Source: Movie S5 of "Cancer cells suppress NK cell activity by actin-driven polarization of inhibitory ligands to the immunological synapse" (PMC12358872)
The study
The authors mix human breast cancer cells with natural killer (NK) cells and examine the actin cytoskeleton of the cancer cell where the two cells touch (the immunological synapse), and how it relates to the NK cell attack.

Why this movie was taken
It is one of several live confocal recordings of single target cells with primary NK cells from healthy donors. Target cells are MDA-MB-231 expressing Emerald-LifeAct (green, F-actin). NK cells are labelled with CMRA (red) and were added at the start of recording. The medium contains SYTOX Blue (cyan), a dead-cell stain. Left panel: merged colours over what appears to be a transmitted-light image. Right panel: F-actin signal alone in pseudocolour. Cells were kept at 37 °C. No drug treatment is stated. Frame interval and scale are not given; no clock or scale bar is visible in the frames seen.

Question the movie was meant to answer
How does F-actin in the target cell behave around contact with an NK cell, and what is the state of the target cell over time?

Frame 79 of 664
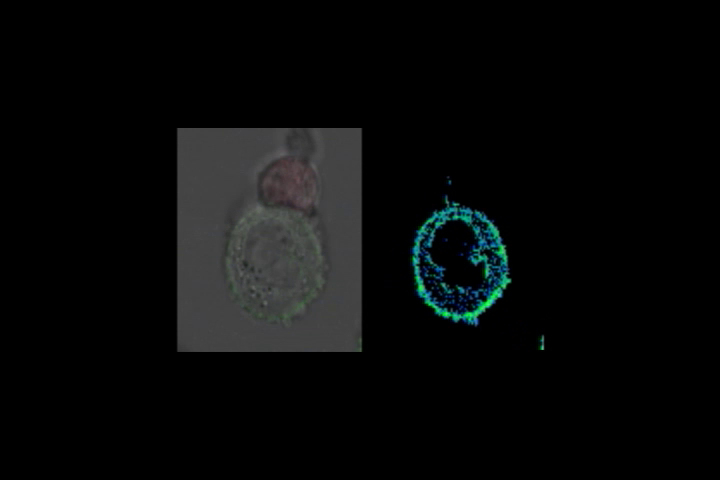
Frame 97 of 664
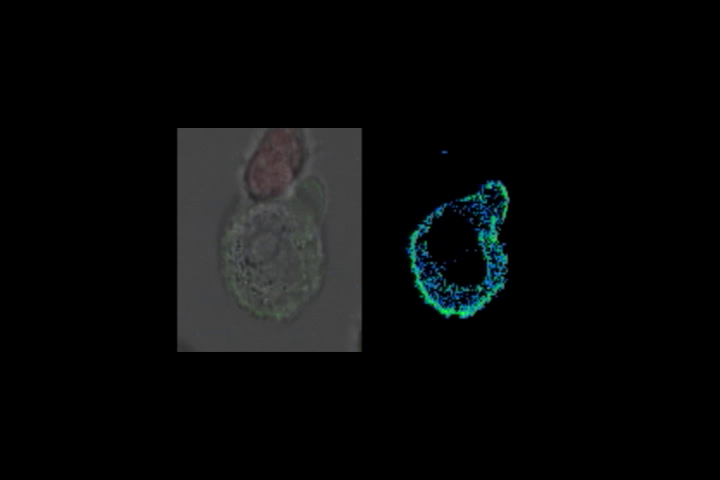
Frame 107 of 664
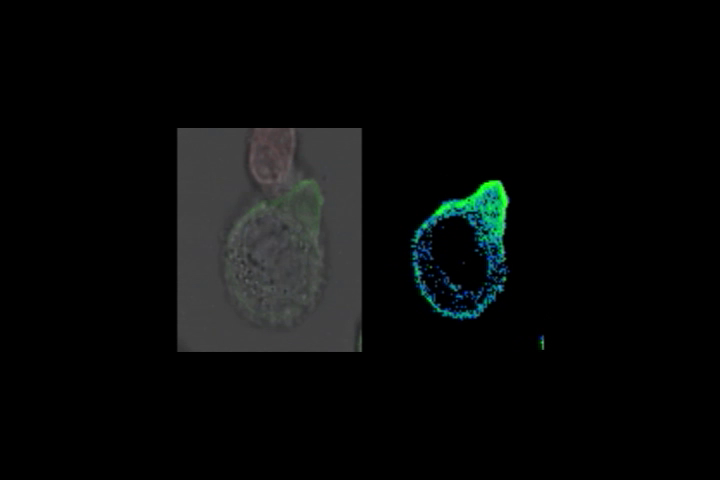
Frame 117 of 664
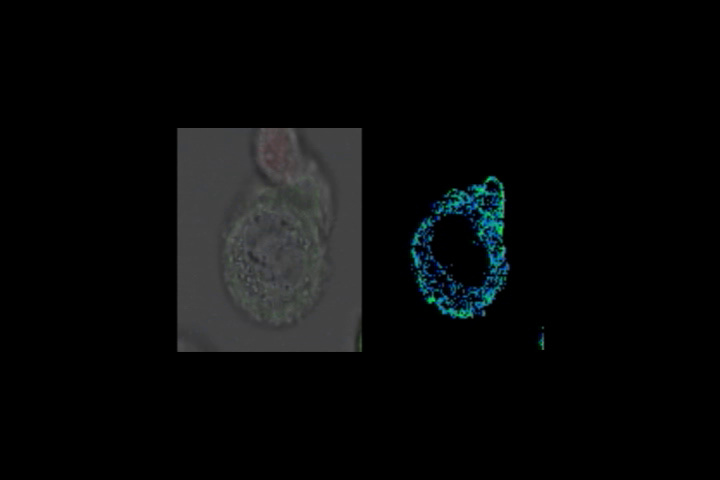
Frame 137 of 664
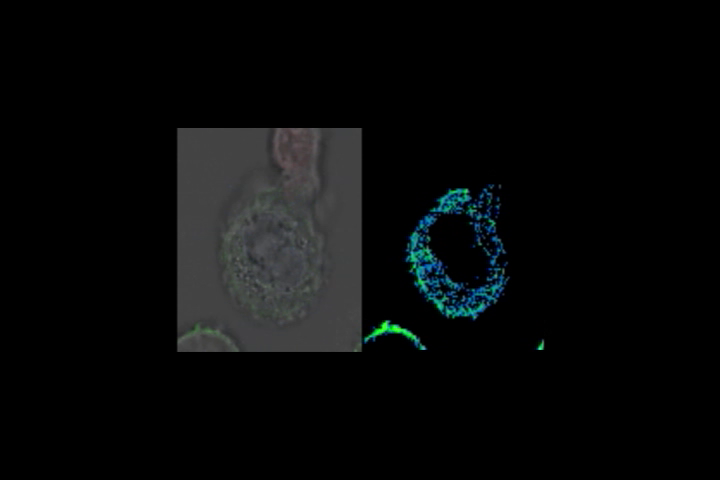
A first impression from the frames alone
One-step, strongly polarised actin burst after the membrane has begun to leak. Seen: faint SYTOX is already present at 97. At 107 LifeAct is intense under the NK cell and throughout the bleb with a stronger rim, and by 117 it is gone. The far cortex fades at the same time. Known: cells can recruit actin to wounds after calcium entry. Inference: accumulation at the NK-facing side may here be a damage or repair response rather than a protective synapse made before attack. A fixed-cell snapshot at this moment could be scored as synaptic actin accumulation in a cell already leaking.

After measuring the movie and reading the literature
Dying cancer cell briefly shows actin facing its killer
In one of three filmed cancer cells killed by natural killer cells, bright actin appeared at a single time point along the attacked side and its first bleb, after most of the actin shell had faded and probably after the membrane had begun to leak; the paper's still-image series skips that moment.

The boldest claim kept is small: in one of three killed target cells, at one acquired time point, bright actin faced the NK cell after the first bleb had formed and probably after leakage had begun. The mechanism could not be tested here: no calcium signal, volume dye, repair marker or inhibitor was recorded, and only one optical plane exists. The one test of generality came out against it: S4 has NK-side actin starting before detectable dye, and S6 shows no burst, with only six time points.

In Movie S5 the target starts with an even actin shell. Between frames 69 and 79, with the NK cell attached, the far cortex falls from 19 to 8 units. A neighbour's signal falls in the same step and the image shifts by five pixels, so plane change may add to the loss. The nuclear dye index rises from 0.13 to 1.15, dips to 0.91, and is 1.60 at frame 97. The cytoplasm does not follow until 97, and then weakly. Leakage before the burst is therefore probable, not proven.

At 97 a bleb stands beside the NK cell with little LifeAct. One step later, about 66 s, its rim rises from 4.6 to 16.8 and its lumen from 2.8 to 9.1. The NK-facing side of the actin-only panel rises from 68 to 165 while the far side falls from 127 to 74. At 117 nearly all of it has gone and the membrane outline lies outside the remaining green. Saturation and a global gain jump are excluded. A change of plane is not: in-plane green rises 41% and texture correlation is lowest at these steps.

The likeliest reading is cortex reassembly under a bleb in a cell too damaged to retract it, since actin-poor expansion followed by reassembly is established in living cells. Actin recruitment to pore damage is also known and may overlap; the cell did not seal. A protective synapse made before attack is very unlikely for this burst.

The paper labels this cell as showing little or no remodelling, and Fig. S1E passes from 7:45 to 11:05, omitting the bleb's first appearance and the burst. Whether such a moment would be scored remodelling-positive was not tested with the authors' pipeline; my own ratio was already above 1 before contact. Fig. S2 finds fewer dying cells in the positive class, so this brief event is unlikely to drive the paper's result. What remains is an unreported single example of a known kind of behaviour, worth checking with faster volumetric imaging aligned to dye entry.

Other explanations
(a) Calcium-triggered wound/repair actin, about 0.2, may overlap with the bleb reading. For: probable prior dye entry, NK-facing side, known Ca-dependent F-actin repair domains (PMC11387490). Against: dye keeps rising, so no sealing; no calcium, annexin or ESCRT signal imaged.
(b) Plane change or motion bringing a LifeAct-rich part of the bleb into one optical section, about 0.2. For: one time point, in-plane sum +41%, lowest step-to-step texture correlation at 97 and 107 (0.50, 0.45). Against: body sharpness is steady (4.97, 5.20, 5.69); the near side rises while the far side falls, which also excludes a global gain jump.
(c) Cytosolic LifeAct filling an organelle-free bleb, about 0.07. For: bright lumen, no volume dye to test it. Against: the lumen was dim at 97 with the bleb present; rim is about twice lumen; flank cortex rises too.
(d) A protective synapse made before attack, about 0.03. Against: cortex fading, bleb and probable dye come first; the cell dies.
(e) Saturation, display or bleed-through, below 0.02: seen in both panels and below the earlier maximum.

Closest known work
Nearest opened: PMC7817837, actin-poor, high-calcium bleb expansion then rapid cortex reassembly; same actin order, but spontaneous blebs in living DLD1 cells. PMC11387490 (passages): Ca-dependent submembranous F-actin/septin/annexin domains after toxin or mechanical wounds; same idea of actin after damage, no NK cell. PMC8181408 (passages): NK attack on leukaemia cells with LifeAct and SYTOX Blue; synaptic actin starts at contact and persists in survivors, non-responders bleb and die; one picture per 4 min would usually miss this event. PMC10585106 (passages): authors' review, offers synaptic actin aiding repair as speculation. PMC11458426: abstract only. Keefe 2005 and Ritter 2022: seen only as citations. Left as new: one example, in an NK-killed target, of a brief NK-facing actin burst at bleb stage.

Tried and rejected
Rejected: saturation and a global gain jump. Not rejected: plane change at 79 or 107. Green haze as sole cause of the early blue signal is unlikely: S4 with green 4-5.6 gives -0.2 to 0.35 before frame 73, though S4 background is 0.6-1.4, so its own dye onset is clear only from about frame 113 (2.07). 'Dye first, then actin' rejected as a general rule: S4 NK-side LifeAct rises 8.1 to 18.0 by frame 55 with dye index 0.23; S6 shows no burst. Segmentation failed at frame 203 and from 233 and was not used there. The neighbour could not calibrate gain because it leaves the field.

